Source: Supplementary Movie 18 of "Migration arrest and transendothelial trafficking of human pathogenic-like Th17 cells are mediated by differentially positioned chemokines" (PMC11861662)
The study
The authors sort human blood CD4+ T cells into subgroups by their surface levels of the chemokine receptors CCR6 and CCR2, pass them under flow over cultured human endothelial cells, and test how chemokines and their receptors affect what the T cells do there.

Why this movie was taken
It shows one sorted memory subgroup, CCR6-low CCR2-negative, from a healthy donor, on a confluent monolayer of human umbilical vein endothelial cells (HUVECs) pretreated with TNF-α plus IFN-γ for 18-20 h. It belongs to a comparison with HUVECs given TNF-α alone and with other T cell subgroups. No receptor blocker is listed. Single panel, transmitted-light DIC, 20x objective, no fluorescent marker; the grey relief is optical contrast. T cells are perfused at 37 °C at a shear stress of 0.75 dyne/cm2 for 4 min, then 3 dyne/cm2 for 16 min. The printed clock runs from 0 to about 20 min 9 s; the file has 99 frames, so about 12 s apart if evenly spaced. Scale bar 50 µm.

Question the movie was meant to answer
How do T cells of this subgroup interact with the cytokine-treated endothelial monolayer under flow, and how does each cell's behaviour change over time?

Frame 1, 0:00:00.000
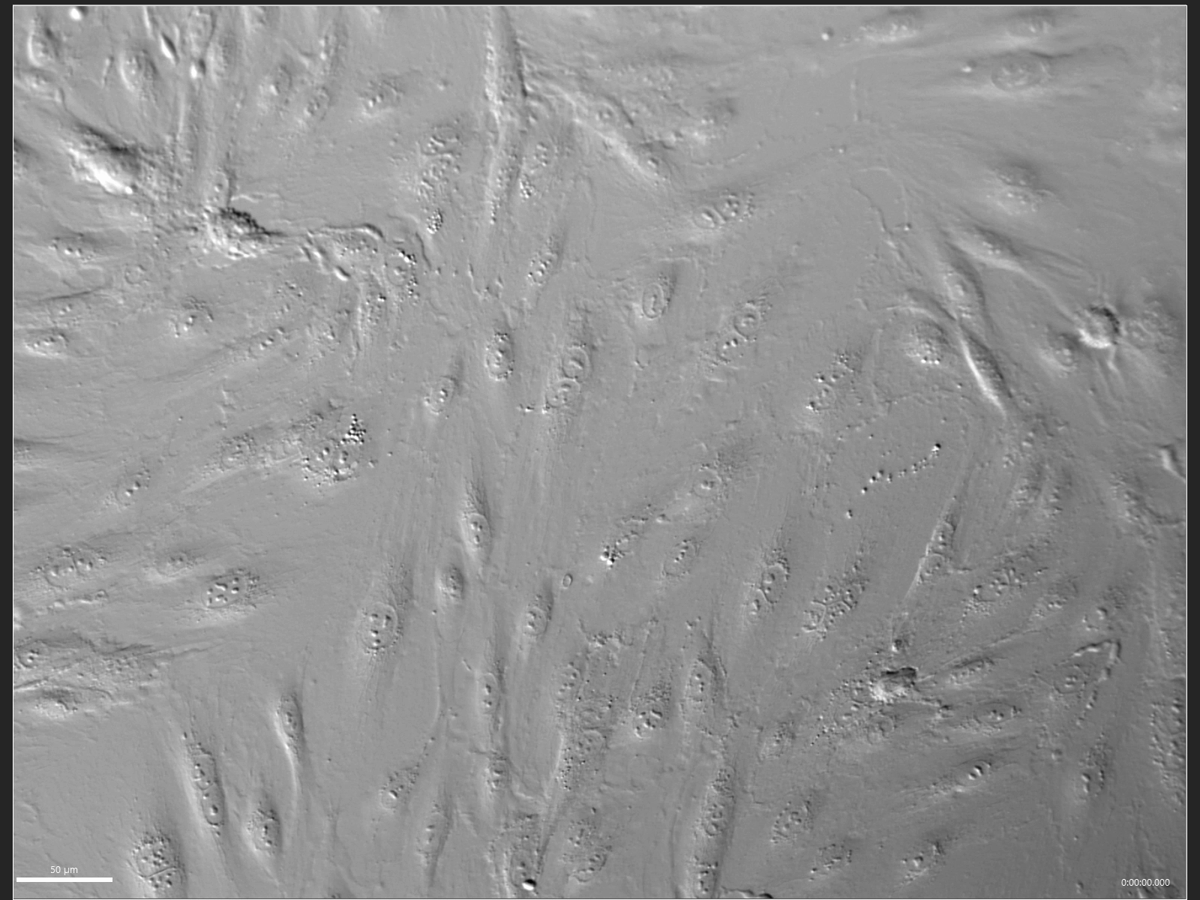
The endothelial monolayer is ready for T cells but almost none have landed, so this frame serves as the baseline. HUVECs lie flat and closely apposed, their oval nuclei with prominent nucleoli ringed by granules and vesicles. Many are elongated and grouped in local swirls, a shape that in other work accompanies long TNF-α plus IFN-γ exposure, though no untreated cells are here for comparison. A few raised, rounded or granular cells are probably stressed or dying.

From other work, TNF-α induces E-selectin, VCAM-1 and ICAM-1, while IFN-γ adds CXCR3 ligands such as CXCL9 and CXCL10. A passing T cell tethers and rolls on selectins or VCAM-1; chemokine signalling through its G-protein-coupled receptors then activates LFA-1 and VLA-4, so it arrests, spreads, crawls and may squeeze between or through endothelial cells. None of these molecules is visible in DIC.

The experiment asks how far CCR6-low CCR2-negative memory cells get along this sequence. Low shear at 0.75 dyne/cm2 favours capture, and the rise to 3 dyne/cm2 tests which bonds hold. The small oval body near the centre, only 5-8 µm long, could be an early T cell or debris; its later behaviour should tell.

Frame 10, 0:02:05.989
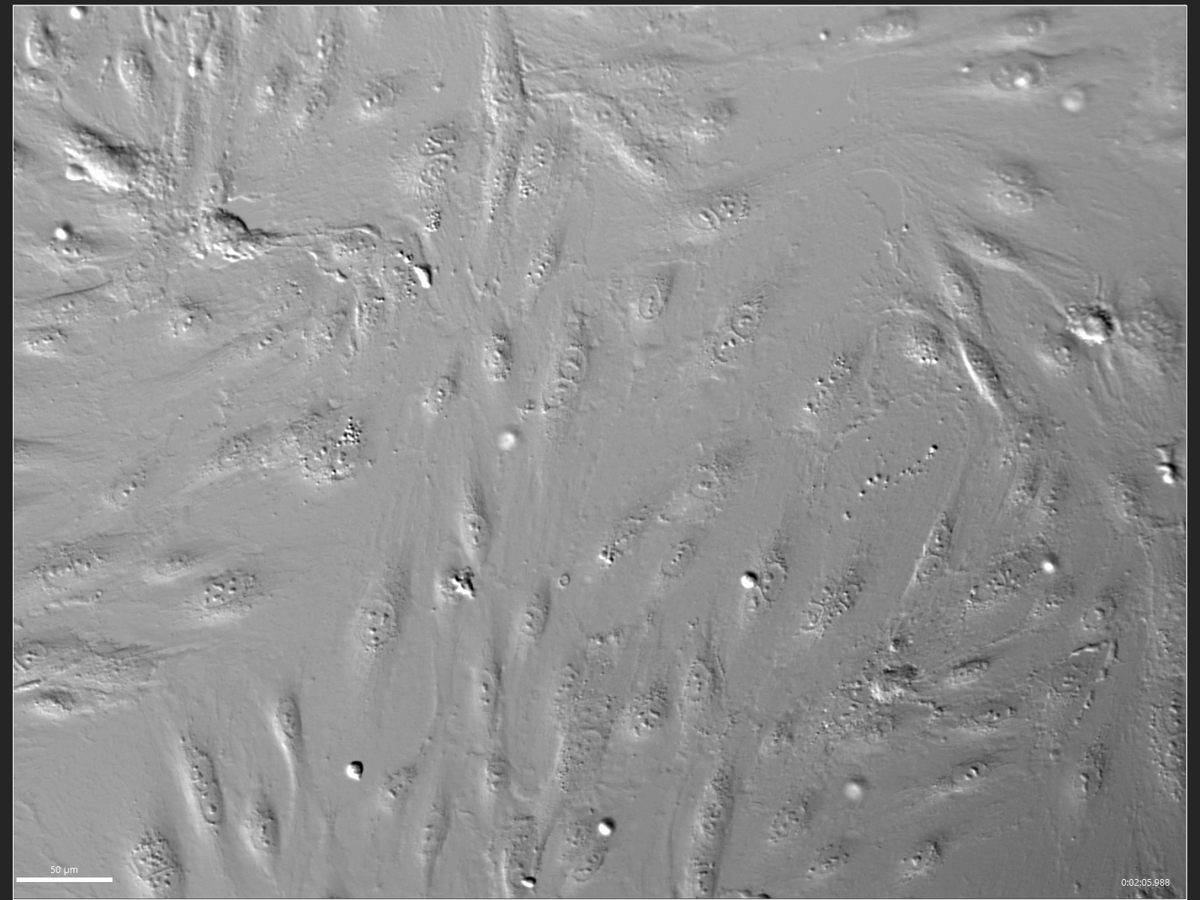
T cells have now reached the endothelium, and under the low 0.75 dyne/cm2 shear a few are converting brief contact into stable adhesion. Many round cells touch down or pass and are gone from that spot by the next view, as expected of short tethers or rolling, though sampling every 14 s cannot separate these from simple transit. Blurred spheres are probably still carried above the monolayer.

The clearest arrest is beside a HUVEC nucleus left of centre: this T cell has held its place for 70 s, and it was already irregular and ruffled in the first view after it landed, so it reshaped within about 14 s. A later arrival at the end of the granular strand has also stayed and become angular, and another has held on near the right margin for nearly a minute. Such reshaping suggests actin-driven polarization, probably after chemokine-triggered integrin activation, although in human CD8 memory T cells on TNF-α-treated HUVECs about half of arrest resisted pertussis toxin, which blocks Gi-coupled chemokine receptors (PMC5869018). Two others, right of centre and lower left, have held position for about 28 s but remain round, so polarization lags arrest by different times. No T cell has clearly crossed the monolayer.

The small oval body near the centre has not moved or changed shape, which favours debris or an endothelial structure over a T cell.

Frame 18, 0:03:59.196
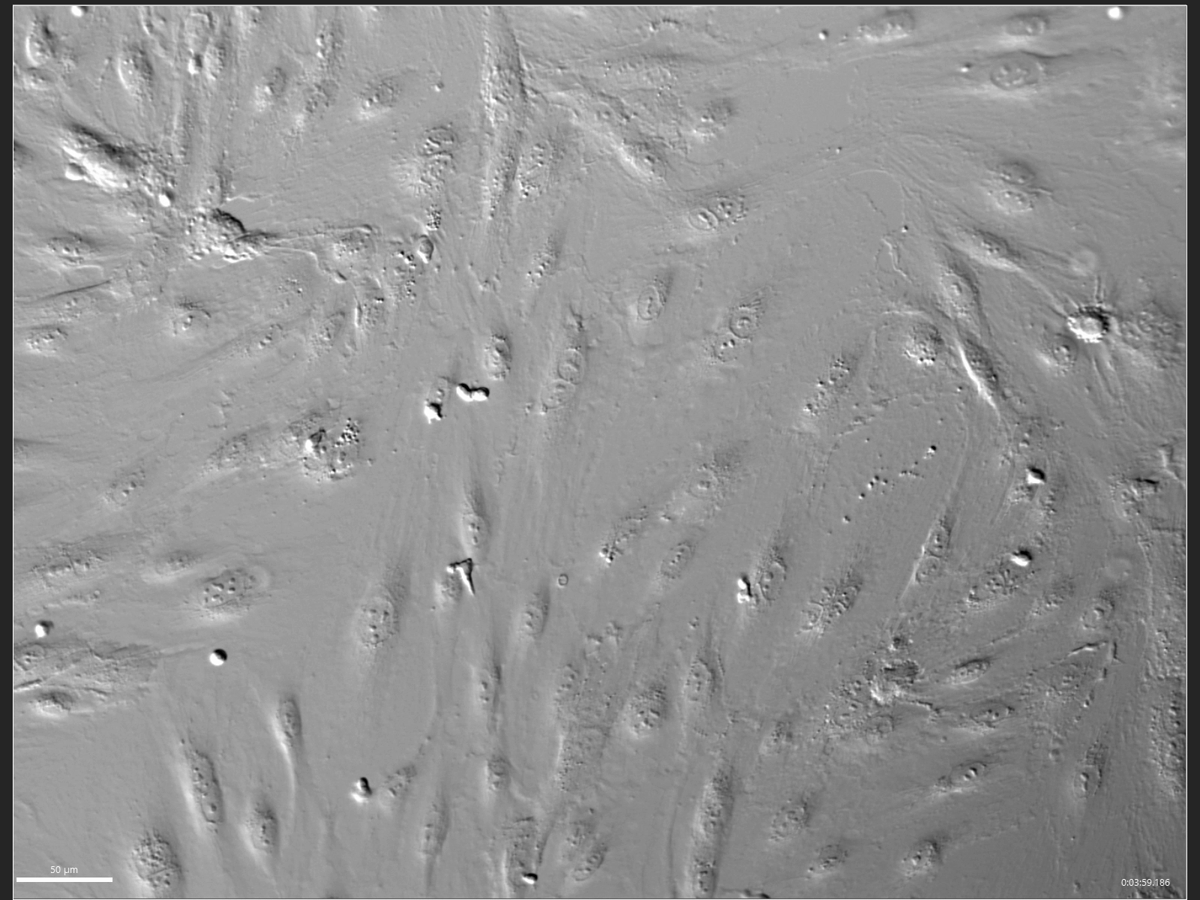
The low-shear capture phase is ending with about eleven T cells firmly arrested, and most have begun to polarize. On the left-centre endothelium two cells landed round side by side and became elongated within roughly 30-45 s, whereas a third, close by, was already angular in its first view, less than 15 s after landing. Another settled on a vesicle-rich HUVEC, and two arrivals in the right half stayed but have only begun to lose their round shape. The two cells I described earlier as round have now put out lobes, so they were probably just slower to polarize. This fits integrin-mediated arrest followed by actin-driven spreading, although the chemokine trigger is not visible.

The first arrested cell has grown a pointed extension but still sits by the same HUVEC nucleus. Another has shifted about 10 µm across the flow axis shown by streaking passers-by, so it is probably crawling rather than being dragged. Many other contacts still ended in loss.

Most adherent cells keep strong DIC relief, so they probably remain on top. The T cell at the granular strand has not left: over the past minute it flattened into a low, textured disc and moved about 10 µm. It may be spreading on the surface or making a first attempt at entry.

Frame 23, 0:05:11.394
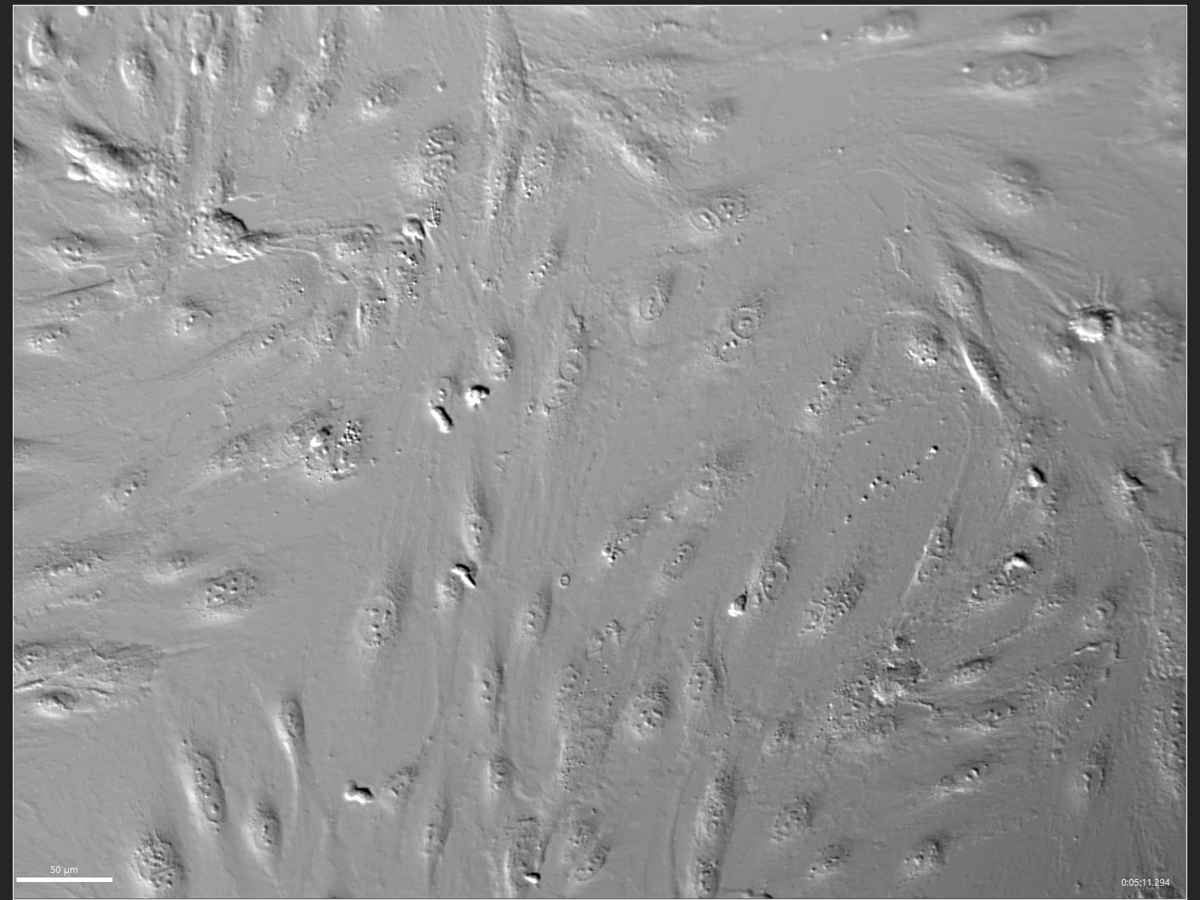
The polarized T cells are resisting the rise in shear to 3 dyne/cm2 and have kept remodelling. All the clearly arrested cells persist, whereas round cells seen on or just above the left endothelium are gone within about 14 s of the change. Those were either weakly tethered or still in transit. The lack of new arrests fits faster flow limiting capture, or fewer T cells being perfused after the loading phase.

In the left-centre group, the third cell has drawn out into a rod and advanced about 5 µm, while the neighbouring pair has drawn together into one compact, lobed body. The first arrested cell has pulled in its long extension without leaving its HUVEC nucleus, and the cell right of centre has shifted about 10 µm. Repeated extension and retraction suggests actin-driven probing and crawling, probably anchored by LFA-1 or VLA-4.

The T cell that had flattened at the granular strand has crawled about 12 µm further along the endothelium and regained relief, so its flattening was reversible and did not by itself mean crossing. I see no definite crossing.

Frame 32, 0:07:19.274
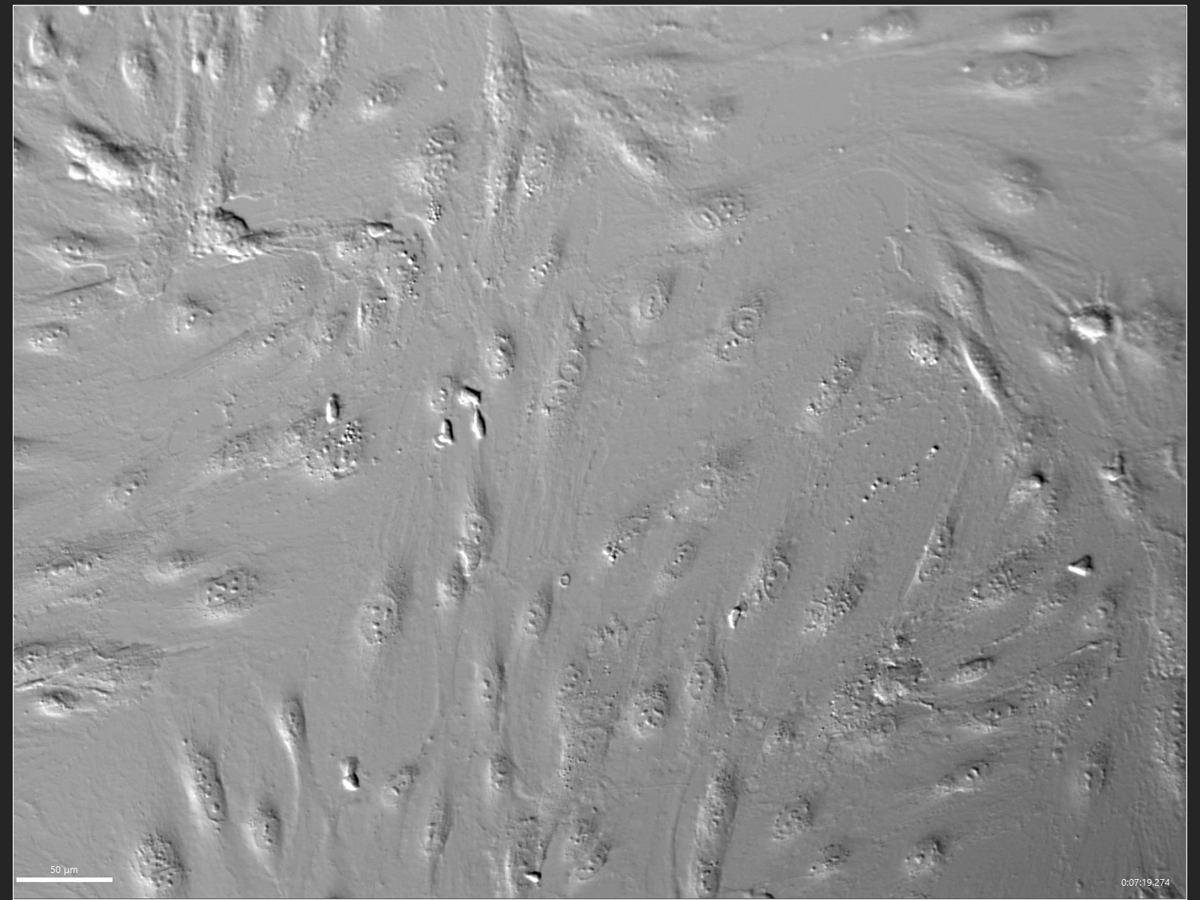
The T cells have moved from probing in place to sustained crawling, and one is now probably crossing the endothelium. The first arrested T cell, by the HUVEC nucleus below the left-centre group, pushed out a thin, flat lobe from its raised body; the flat part grew as the raised part shrank, until within about a minute only a broad, faint outline remained, reaching toward the next nucleus. A raised rear with a flat front is how a T cell part-way through a monolayer looked in paired DIC and reflection imaging (PMC5810271), so diapedesis fits better than detachment, although flattening on top remains possible. It began over four minutes after arrest. A T cell beside a nucleus right of centre is shrinking to a narrow bright remnant and may be starting the same step.

Others still crawl on top: the triangular T cell on the right-hand endothelium has travelled roughly 30 µm, about 15 µm/min, keeping a sharp outline. Another has emerged from a vesicle-rich HUVEC as a rod. Such movement probably reflects integrin adhesion and actin turnover, perhaps in search of a permissive crossing site.

The lobed pair has drawn apart again into two touching cells.

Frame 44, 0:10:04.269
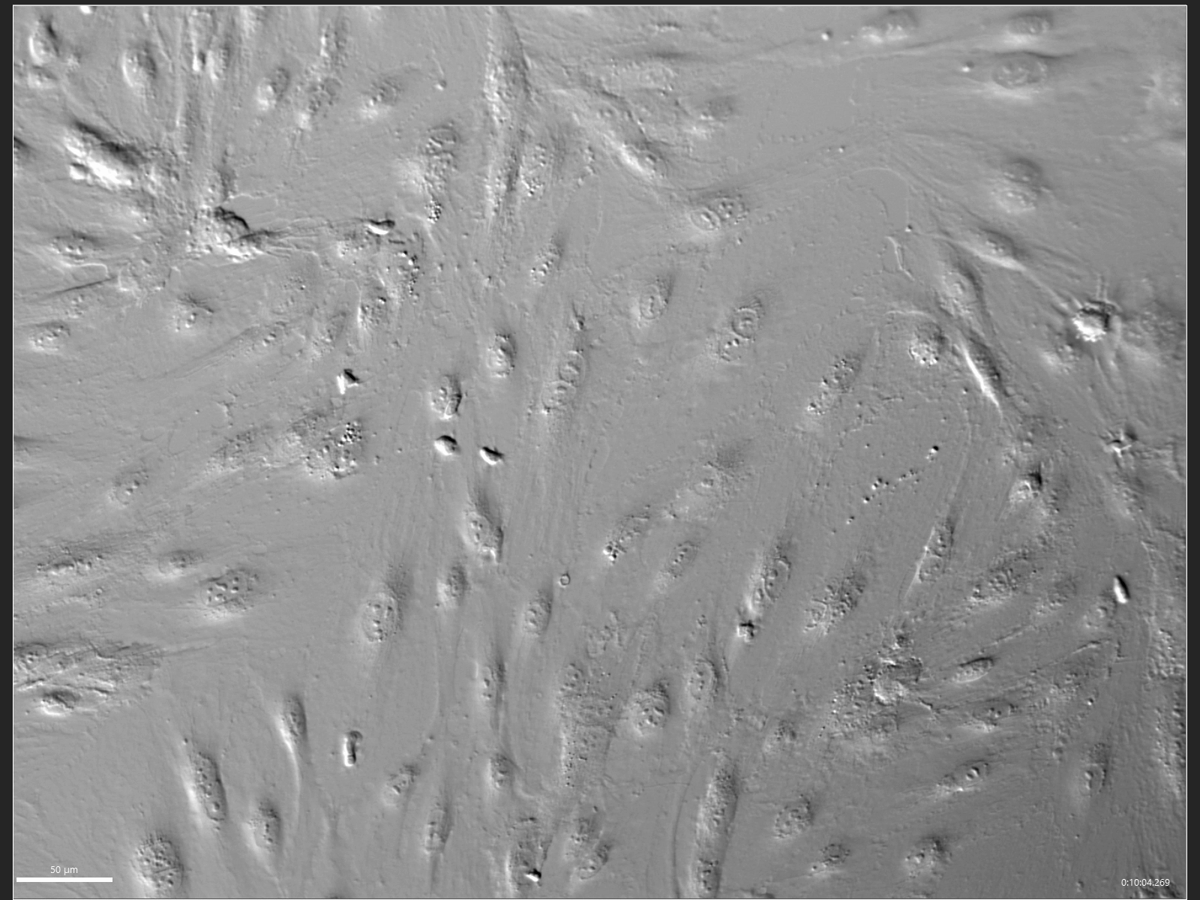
A second T cell is now probably crossing or spreading thinly against the endothelium, while its neighbours keep crawling on top. The upper cell of the left-centre group lost its sharp relief over roughly 50 s as a flat, dark-flecked outline spread against the adjacent HUVEC nucleus. That persistent outline argues against detachment, although DIC cannot show whether it crossed at a junction or through the cell body. Its former partner has separated and crawled about 18 µm away, so their contact was temporary.

The earlier crossing candidate has moved, still flattened, around its HUVEC nucleus, whose outline stays visible where the two overlap; this strengthens the case for migration beneath the monolayer. The cell right of centre almost vanished, then reappeared as a small textured body, so its crossing remains unresolved.

The right-hand T cell has elongated and moved a net 25 µm or so. Others crawl in differing directions, which shear drag alone would not produce. No new arrest or clear loss is evident: firm adhesion holds, but the cells reach the flattened stage at different times.

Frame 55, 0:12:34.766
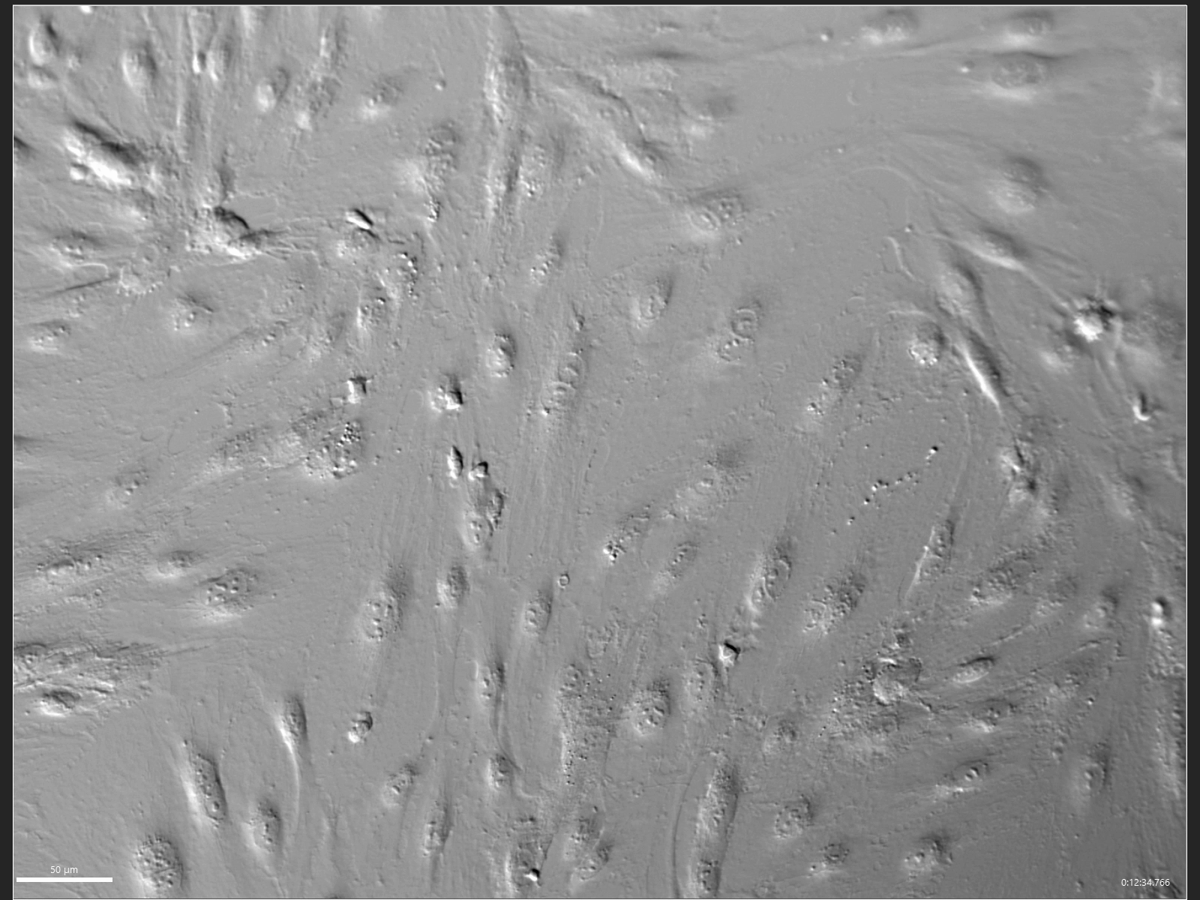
The T cells remain firmly attached under 3 dyne/cm², but crossing now looks slower and less certain than I implied. The upper left-centre T cell I called probably crossing has regained raised, sharp relief against its HUVEC nucleus, so it may have paused partway, backed out or only flattened on top. The cell right of centre has also regained a compact raised body and crawled about 16 µm, which argues against completed diapedesis.

The earliest crossing candidate stays flat and has moved along its HUVEC nucleus to the opposite end, still consistent with migration beneath the monolayer. The two cells between these nuclei have converged; one has shrunk and become irregular with a thin strand behind it, perhaps a stretched uropod or the start of entry. A T cell on the right endothelium has dissolved into low, textured relief and is another possible crosser.

Elsewhere, the right-hand T cell crawled about 24 µm, roughly 10 µm/min, then rounded up. Such repeated shape cycling is probably integrin-anchored probing.

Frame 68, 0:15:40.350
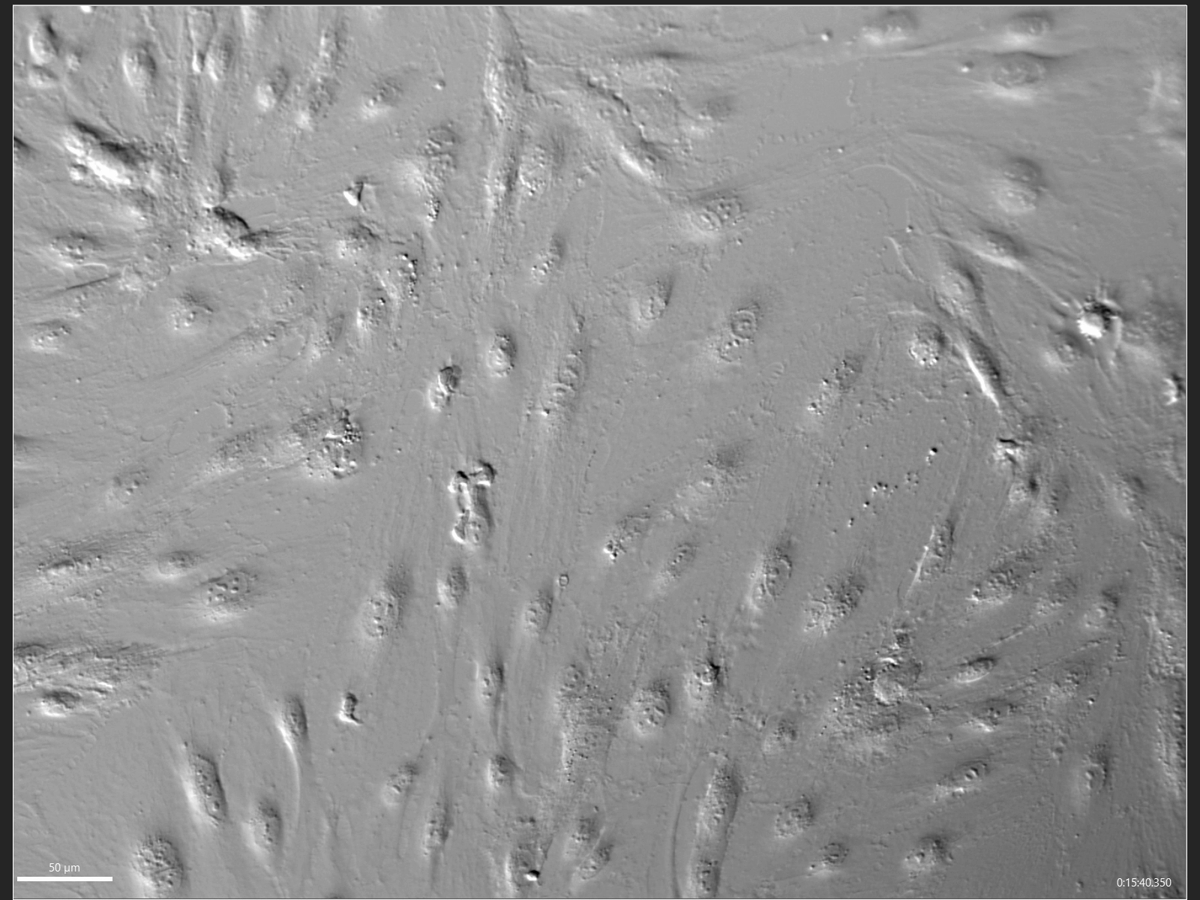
Flattening that fits crossing has spread to about half of the T cells, but it comes and goes and the rest still crawl on top. In the left-centre group, the two converging cells have met the earliest crossing candidate, and flat, lobed outlines now frame one HUVEC nucleus, too merged to count. Successive entry at one permissive site is possible, perhaps with the first cell easing the way for others, but clustering on top is not excluded.

The T cell that had left the vesicle-rich HUVEC has turned back and crawled about 20 µm into it, leading with a broad low lobe and trailing a narrow knob, probably its uropod, until its outline was hard to separate from the vesicles. The one right of centre faded against its nucleus over about 1.5 min. Both remain traceable, which rules out detachment, but the latter has faded and recovered before.

The low-relief cell on the right endothelium has regained sharp relief, which weakens my crossing reading. The upper-left and lower-left cells remain raised and crawl only about 10-15 µm. The fast right-hand T cell has crawled out of view at the edge of the field, still raised, so its fate is unknown. Progress remains asynchronous.

